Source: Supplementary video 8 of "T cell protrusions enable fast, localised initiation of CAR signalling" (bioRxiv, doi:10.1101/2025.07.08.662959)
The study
The authors tag signalling proteins at their endogenous loci in human Jurkat T cells, express a HER2-specific chimeric antigen receptor (CAR), and film the living T cells meeting HER2+ SK-BR-3 breast cancer cells. They compare protein distribution in actin-rich protrusions and in the main body membrane.

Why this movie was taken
It follows the phosphatase CD45, a negative regulator of CAR activation. The Jurkat cell (right) expresses HER2-CAR-GFP and endogenously Halo-tagged CD45 labelled with CA-JFX650. The SK-BR-3 cell (left, magenta) is stained with CellMask Orange. The T-cell channels appear cyan and yellow, green where they overlap; the colour key is not given, but yellow is probably the CAR and cyan CD45. Single panel, live confocal, 37 °C. Such series were taken at 4 s per frame for analysis; this movie's interval is not stated, and the printed clock reads 00:00 in both first and last frames, so it is not usable. Scale bar probably 5 µm (not stated for the movie).

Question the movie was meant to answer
Do CD45 and the CAR change their distribution on the T-cell membrane when it meets the target cell, and if so where and when?

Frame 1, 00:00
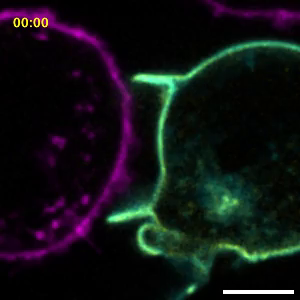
The T cell is probing a tumour cell it has not yet visibly engaged. Its CAR binds HER2 on the SK-BR-3 surface, and its CD3ζ-type signalling tail must then be phosphorylated by kinases such as Lck. CD45 opposes this by stripping those phosphates, although it also keeps Lck active by removing an inhibitory one. In other T-cell contacts, CD45's bulky extracellular domain is squeezed out where receptor and ligand hold the membranes close, tipping the balance toward phosphorylation. This movie tests whether CAR and CD45 separate in this way, and whether that begins in protrusions or on the main body membrane.

At this moment the T cell extends two slender protrusions toward its target, presumably actin-supported, while the body membrane between them remains separated by a clear gap. The upper tip lies closest to the tumour membrane, but no contact is resolved. CAR and CD45 overlap along both protrusions and the facing membrane, so there is no obvious exclusion yet. Both signals are stronger in the protrusions, but closely apposed or folded membrane could produce that without true enrichment. An internal pool carrying both proteins is probably Golgi or endosomal membrane.

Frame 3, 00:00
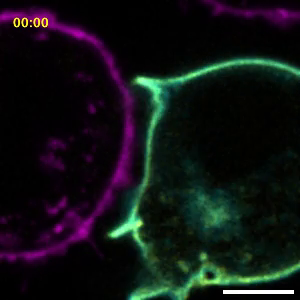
The T cell body is closing on its target while its protrusion tips hardly advance. The upper tip stays beside the tumour membrane as its base moves forward, and the facing membrane follows, roughly halving the gap in places. This fits a tip held by adhesion or CAR-HER2 binding while the cortex flows or pulls up behind it, but whole-cell drift with protrusion shortening would look similar. The lower protrusion also shortens and tilts, without resolved contact.

Beneath it, the rounded lobe broadens and merges into the advancing body outline, probably as cortical actomyosin reshapes the cell. On the underside, folded membrane now surrounds a dark pocket, perhaps a forming macropinosome or a fold cut in cross-section.

CAR and CD45 still overlap along the protrusions and facing membrane, so no clear CD45 exclusion has begun. A small CAR-richer spot at the lower protrusion's inner end lies away from the target, so it is not evidence of contact-driven sorting.

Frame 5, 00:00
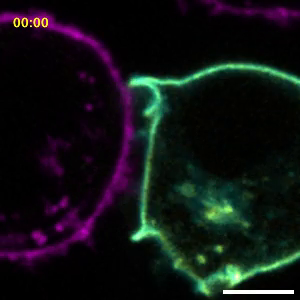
The T cell now appears to touch its target through one protrusion, while the rest of its front holds back. The upper tip reaches the tumour membrane with no resolvable gap, its shaft straightens, and a short second spur projects from the membrane just beneath it. Actin polymerisation probably drives this extension, with CAR-HER2 binding or adhesion able to hold the tip.

Contrary to the earlier closing trend, the lower front withdraws: its protrusion shortens as the facing membrane straightens, which suggests cortical tension or retraction. The underside folds also pull in, and the dark pocket collapses into a bright membrane clump, favouring a transient fold over a macropinosome.

CD45 remains with CAR up to the contacting tip, so no exclusion is resolved there; the contact may be too new or too small. The internal pool brightens and becomes relatively CAR-richer, and CAR-rich vesicles stand out near the underside, perhaps through trafficking, though movement into the focal plane could explain both.

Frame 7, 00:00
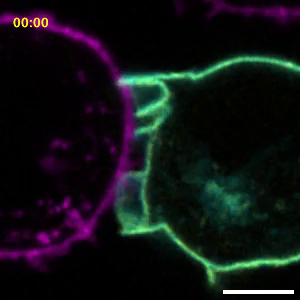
The T cell now reaches across the gap with several protrusions while its main body membrane stays back. The upper contact persists as its shaft lengthens, partly because the tip advances and partly because the base recedes, so the tip is probably anchored. Two shorter protrusions below it nearly reach the target. The lower protrusion re-extends, reversing its earlier withdrawal. Beside it a faint veil appears, then brightens and gains a sharp rim overlapping the tumour edge, probably an actin-driven lamellar sheet or ruffle cut obliquely. Protrusions let CARs sample HER2 without moving the whole cortex.

CAR and CD45 still colocalise along the shafts and veil, so no CD45 exclusion is resolved. A CD45-richer fringe lines the upper shaft, but movement between channel exposures could cause it.

The underside clump smooths out, leaving a short spike, possibly a retraction fibre. The internal pool loses its CAR-rich look and the vesicles disappear, so the earlier CAR-rich appearance was transient, through trafficking or focus change.

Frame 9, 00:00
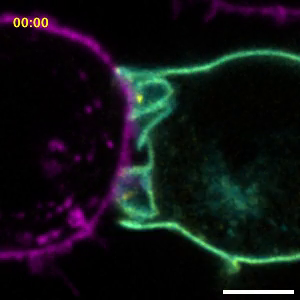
The CAR and CD45 now begin to separate, first in protrusive membrane beside the target. A faint CAR-rich, CD45-poor patch appears in the lower veil and strengthens, then a brighter compact spot appears between the upper contacting protrusions. HER2 binding could trap the CAR there while close apposition squeezes CD45 out, but neither spot sits on a clearly resolved contact edge, so CAR-bearing vesicles or endocytosed CAR remain possible.

The tumour cell is also reaching across. Within the lower veil, faint tumour membrane now spreads most of the way from the tumour edge to the T-cell body, probably as a tumour-cell ruffle or projection, although a T-cell sheet could be drawing it out. The T cell could therefore meet HER2 inside the gap, not only at the tumour edge.

The second protrusion gains contact and keeps it, while the upper tip spreads into a broader sheet along the tumour membrane. The third bends back toward the body, apparently unanchored.

The main body membrane still holds back, even receding slightly at its lower corner, and shows no comparable sorting yet. The internal pool dims, possibly through focus change.

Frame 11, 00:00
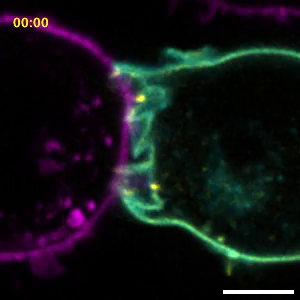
The tumour cell now touches the T-cell body through a projection of its own, and CAR gathers where it lands. Behind the lower veil, tumour membrane narrows into a thin strand that crosses the gap, and a compact CAR spot emerges on the body membrane at its end, rising to more than three times the CAR level of distant membrane. The strand had reached most of the way before the spot appeared, so HER2 carried on it probably traps the CAR. The first clear sorting on the main body therefore comes from a tumour projection rather than from the body closing the gap.

At the spreading upper tip, CAR also becomes enriched where it meets the tumour membrane, about twofold, but CD45 has not clearly fallen there. The compact CAR spot below brightens without moving, which favours an anchored microcluster over a freely moving vesicle, and the CAR-rich patch in the lower veil persists.

The T cell is widening its protrusive contact, probably by actin-driven spreading: the third protrusion broadens into a sheet, while the lower protrusion swings up and merges with the veil. CAR also predominates in the underside spike and a nearby punctum, where no tumour membrane is seen, so trafficking probably explains those. A new ruffle on top of the cell carries both proteins.

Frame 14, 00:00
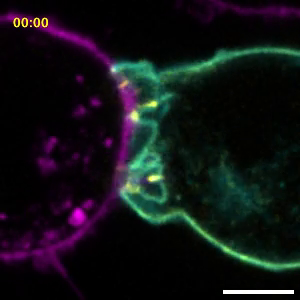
The T cell is concentrating CAR at discrete contacts made by both cells. The second protrusion's tip brightens into a compact CAR-rich spot directly against the tumour membrane, while its shaft keeps both proteins. CAR there rises to more than three times the level of distant membrane, whereas CD45 stays near that level, so HER2 trapping of CAR is clearer than loss of CD45. Another CAR patch overlaps tumour membrane just inside the upper tip, whose outermost corner now carries both proteins.

On the body behind the veil, the CAR spot elongates along the end of the tumour strand, which now runs continuously from the tumour edge to it. This favours CAR lining a tumour-cell projection over a tubular endosome. The compact spot above the second protrusion also stretches into a streak, its brightest end moving away from the target; faint tumour membrane lies along it, so it may be a second projection or a tether being drawn out.

The third protrusion reaches the target beside the veil as the front folds into loops and the flanks pinch in, probably through actomyosin remodelling. The top ruffle flattens without sorting, and the underside spike disappears.

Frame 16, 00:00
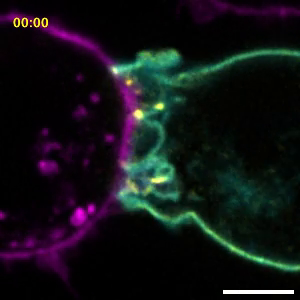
The T cell is holding its CAR-rich contacts while the membrane between them pulls back. The facing membrane bows inward and the lower folds shift toward the body, yet the second protrusion's tip stays on the target as its CAR spot rounds up and remains CD45-poor. The tumour membrane there bulges slightly toward the T cell, suggesting that the contact bears tension, probably from T-cell actomyosin, though small tumour-cell movements could contribute.

The CAR streak above condenses into a spot as its target-facing tail fades, and shifts slightly inward. Retrograde actin flow, a shortening tether or endocytosis could each explain this. The CAR patch inside the upper tip also compacts, while the spot behind the veil persists and a further CAR patch emerges in the veil.

The third protrusion now overlaps the tumour edge, still with CD45. The upper sheet quickly throws up a large ruffle, probably actin-driven; away from the target it keeps both proteins, so protrusion alone does not seem enough to exclude CD45.

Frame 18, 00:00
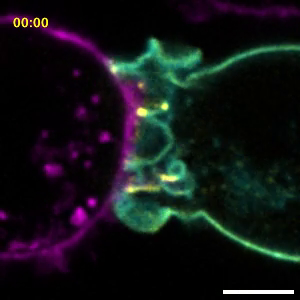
The T cell is gathering CAR along its lower protrusive contact while throwing out a new membrane lobe beside it. Scattered CAR patches in the veil first align, then join into a CAR-rich, CD45-poor line running inward from the tumour edge. The CAR may be lining a thin tumour-membrane fold or tether, where HER2 binding and close apposition could exclude CD45 along its length; faint tumour-membrane haze nearby supports this, but a tubular endosome is not ruled out.

Just below, the lobe swells steadily against the tumour edge and carries both proteins throughout, like an actin-driven sheet cut en face, though a pressure-driven bleb is possible. Again, protrusion alone does not exclude CD45.

The second protrusion's CAR spot remains on the target, while the facing membrane bows further inward and the spot above moves back with it, favouring cortical pulling. The outer CAR patch inside the upper tip fades, leaving only a weak neighbouring spot, so not every cluster is stable.

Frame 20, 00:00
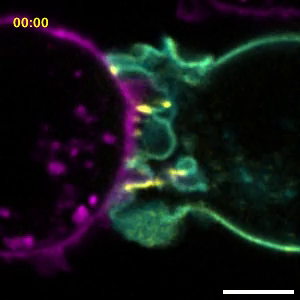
The T cell is drawing its CAR contacts out into lines while its front continues to pull back. The CAR line in the lower veil brightens and becomes more continuous from the tumour edge inward, still CD45-poor. The second protrusion's round spot stretches inward, with weak CAR now bridging toward the spot behind it. The loop and CAR streak behind the veil shift toward the body, so retrograde cortical pull on anchored membrane is plausible. HER2-bound CAR lining thin tethers would look like this, though I cannot exclude endocytic tubules.

The T cell also appears to make new contacts: small CAR-rich puncta become distinct on the tumour membrane facing the withdrawn loop, perhaps from sheets just out of focus or membrane left behind. At the upper tip, CAR brightens in a compact spot as a second fold reaches the tumour above it, while the weak inner spot vanishes.

The lower lobe keeps expanding away from the contact and retains CD45 alongside CAR, again arguing that protrusion alone does not sort them.

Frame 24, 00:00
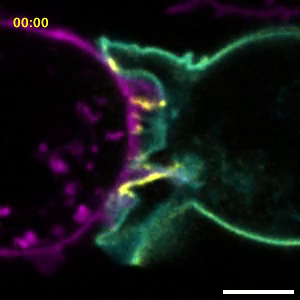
The T cell is spreading actively at both ends of its contact. At the top, the ruffles smooth into one sheet with cytoplasm inside, probably actin-driven, and its edge climbs along the tumour membrane. The CAR spot beneath lengthens into a CD45-poor strip pressed on the target, while the newest tip still carries both proteins. This suggests that sorting follows contact rather than protrusion itself. The lower lobe thins into an angular sheet that also keeps both.

Between them, the facing membrane moves back toward the target, reversing its inward bowing. Puncta on the tumour surface persist, so they are probably real contacts. The second protrusion's CAR breaks into an uneven line toward the spot behind.

The lower CAR line brightens and joins the streak behind it, now spanning the gap to the T-cell body with little CD45. Tumour membrane forms a continuous strand along the same course and into the pocket of T-cell membrane at its end, so this is probably a tumour projection or tether lined by CAR-rich membrane, rather than a row of endosomes. Tumour-membrane haze also fills the upper pocket, yet its arched T-cell border retains CD45, so nearby target membrane alone does not guarantee exclusion.

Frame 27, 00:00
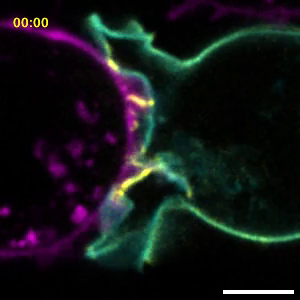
The T cell body now closes on its target while its CAR-rich contacts keep their composition. The facing membrane advances steadily and sharpens, at least halving the gap in places, and the second protrusion's CAR line shortens to match. The line also consolidates into a nearly continuous, CD45-poor strand ending in a spot on the body border. This fits a HER2-anchored tether or protrusion taken up as the body approaches, though cortical pushing or whole-cell movement could drive the advance. Apart from such spots, the body membrane retains CD45 and still stops short of the target.

Above, the sheet extends its tip beyond the CAR strip and away from the tumour surface, carrying both proteins, while the strip stays in place. Sorting therefore continues to follow close contact.

The lower CAR line now turns into a curved fold that runs on toward the lower body corner. Tumour membrane continues along this fold toward its CAR-rich end, so the tumour projection probably bends there and indents the T-cell body, bringing HER2 well behind the front. CD45 stays strong along much of the fold, perhaps because two layers of T-cell membrane flank the projection without being held tightly against it.

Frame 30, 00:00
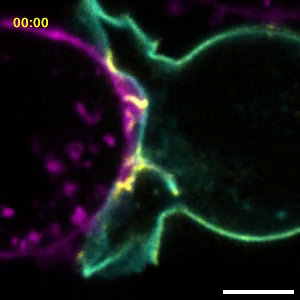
The T cell is drawing its body up to the target and folding its CAR-rich links into the narrowing cleft. The facing membrane flattens and advances, shrinking the pocket. The second protrusion's CAR line fuses with the spot on the body border and bends as that border approaches, like a tether gone slack while both ends stay attached. The lower CAR line steadily steepens, shortens and kinks, becoming a compact CD45-poor patch close to the tumour edge. Body advance, probably helped by adhesion, could turn such links into broader contact, although the facing membrane between them still keeps CD45.

The upper CAR strip lengthens along the tumour membrane, while the sheet beyond it extends further away with both proteins. Below, the angular lobe flattens along the tumour edge, mostly keeping CD45, but a small CAR-rich spot appears and persists at its far tip, perhaps a nascent contact.

The inward fold brightens at its CAR-rich end, deep in the T-cell body, and a thin strand of tumour membrane runs along the fold to that end. HER2 on a tumour projection pushed or pulled into the cell is therefore the likeliest reason for CAR gathering so far behind the front.

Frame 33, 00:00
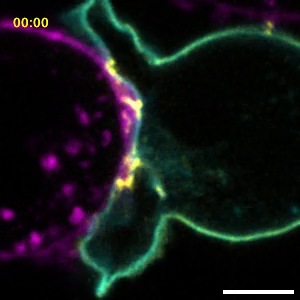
The T cell is consolidating its contact: the body presses further forward while the CAR-rich links become short, compact, CD45-poor patches. The facing membrane narrows the remaining cleft, and the second protrusion's CAR line shortens as its body end brightens and spreads along that membrane. Just above the lower patch, CAR also gathers into a tighter spot on the body border. Sorting is therefore spreading along the main body membrane from the points where the links join it, perhaps as HER2-bound CAR enters new close contacts, while CD45 persists between them.

The lower lobe rounds up steadily as its flattened veil becomes a continuous outline drawn into a short spike, probably through cortical tension and cytoplasmic filling. The CAR spot at its far tip is lost, so that suspected nascent contact did not last. The inward fold swings toward the target with its strand of tumour membrane, bringing its CAR-rich end closer.

On the T cell's upper surface, a small CAR-rich projection grows toward neighbouring tumour-stained membrane, possibly starting a separate contact.

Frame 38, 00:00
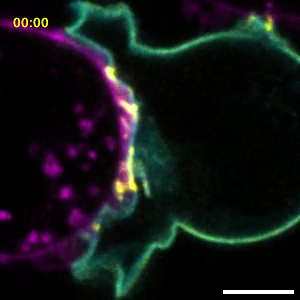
The T cell is now sorting CAR from CD45 over a continuous stretch of its main body membrane, not only at isolated spots. At the lower contact, CAR on the body border extends steadily along the facing membrane until it joins the patch at the tumour edge, forming a line with about three times the CAR of distant membrane and modestly less CD45. HER2-bound CAR probably spreads or accumulates as the membranes draw closer, though a thin film of tumour membrane may lie between. Just below, a CD45-bearing fold closes around tumour-membrane haze without comparable sorting.

The lower lobe becomes angular, and a CAR spot appears late where its edge meets the tumour and brightens, probably a new contact. The inward fold is pressed in against the contact with tumour membrane still inside. Its CAR end fades, recovers and then dims again without being lost, so the projection persists as the body closes over it.

At the top, the sheet lies down along more tumour membrane but keeps CD45, and its CAR is sparse relative to CD45. It may not yet be close enough for binding, or exclusion may lag behind apposition. The upper-surface projection widens into a ruffle with two CAR-rich spots, one brightening beside the neighbouring tumour-stained membrane, strengthening the case for a second contact.

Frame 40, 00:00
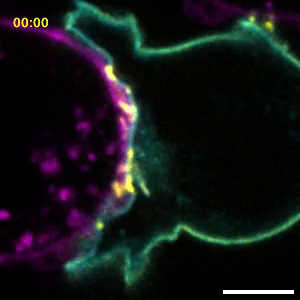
The T cell is holding its sorted contacts while the membrane around them keeps moving, which suggests that HER2 binding anchors the CAR. At the lower contact, the CAR line on the body border draws closer to the tumour edge and becomes more beaded, but stays CD45-poor. The neighbouring patch overlaps tumour membrane more strongly as the gap narrows. A small CAR spot also appears on the upper facing membrane, between two established contacts, so sorting is probably starting at another point on the main body.

Below, the CD45-bearing fold loses its notch and blends with tumour-membrane haze. The lower lobe's CAR spot rounds up and brightens, supporting a lasting contact, while the edge beyond it folds against the tumour and still keeps CD45. Its spike blunts, probably through cortical retraction.

On the upper surface, the ruffle flattens while both CAR spots remain outside its edge, near the neighbouring tumour-stained membrane. Thin tethers or CAR-bearing membrane left on the target could explain this.

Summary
A HER2-CAR T cell must phosphorylate its CAR to respond, and CD45 removes those phosphates, so separating the two proteins should favour signalling. The clock reads 00:00 throughout, so only the order of events is known.

At first, two protrusions reached toward the tumour cell while the body stayed back, with CAR and CD45 together on both. Several protrusions then made contact, and small CAR-rich, CD45-poor spots appeared among them. The tumour cell also sent a thin projection across the gap, and CAR gathered on the T-cell body where it landed. By mid-movie, CAR had concentrated at a protrusion tip on the target and in lines crossing the gap, while new ruffles and lobes carried both proteins. The facing membrane bowed back, then advanced, and the CAR lines shortened into patches as the gap closed. By the end, CAR-rich patches lay along the body membrane, with CD45-bearing membrane between them. HER2 binding probably trapped the CAR while close apposition excluded CD45, and actomyosin probably drove the movement.

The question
Yes: both proteins change their distribution, mainly where the T cell meets tumour membrane. They overlap before contact. CAR-rich spots come first among contacting protrusions, and soon afterwards on the body at the end of the tumour projection. As the gap closes, sorting spreads along the facing body membrane. Free ruffles keep both proteins, so contact matters more than protrusion itself.

CAR enrichment is the larger change: at least three to four times distant membrane at established contacts. CD45 there is only modestly lower, about 0.6 to 1.2 times distant membrane. Blur and stacked membranes can hide deeper exclusion; close contacts of Jurkat cells on artificial bilayers excluded about 30–40% of CD45 (PMC10036606). In another movie of this study, a CAR lacking its signalling part still collects at contacts, which favours binding over signalling as the cause.

The movie answers this partly. Place and order are clear, but timing is not. The channel key is inferred, one plane hides some contacts, and the brightest CAR spots are saturated. One cell, without an activation reporter, cannot show that exclusion triggers signalling.

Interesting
1. CAR-rich lines cross the gap, and one ends in a fold deep in the T-cell body. Tumour membrane runs along that lower line and fold, and in another movie of this study CAR gathers where a tumour projection touches a T cell. I therefore favour tumour projections or tethers over endocytic tubules, strongly for the lower line and moderately for the upper ones. Whether the tumour cell pushes them out or the T cell pulls them is open. Volume imaging with separate membrane labels, and blocking actin in one cell at a time, would distinguish these.

2. T-cell membrane near the contact becomes CAR-poor relative to CD45. The top sheet falls to about 0.6–0.7 of the distant ratio while still free, and to about half once laid along the tumour. CAR may drain into nearby clusters, or newly extended membrane may carry less of it. Confidence is low to moderate. CAR photobleaching and a non-binding CAR would test this.

3. The internal pool starts deep in the cell, and a faint CD45-bearing haze lies just behind the contact at the end. This could be Golgi or endosomes polarising toward the target, as in other T-cell synapses. Confidence is low, since focus and body movement contribute. Volume imaging with Golgi and centrosome markers, with and without dynein inhibition, would test it.

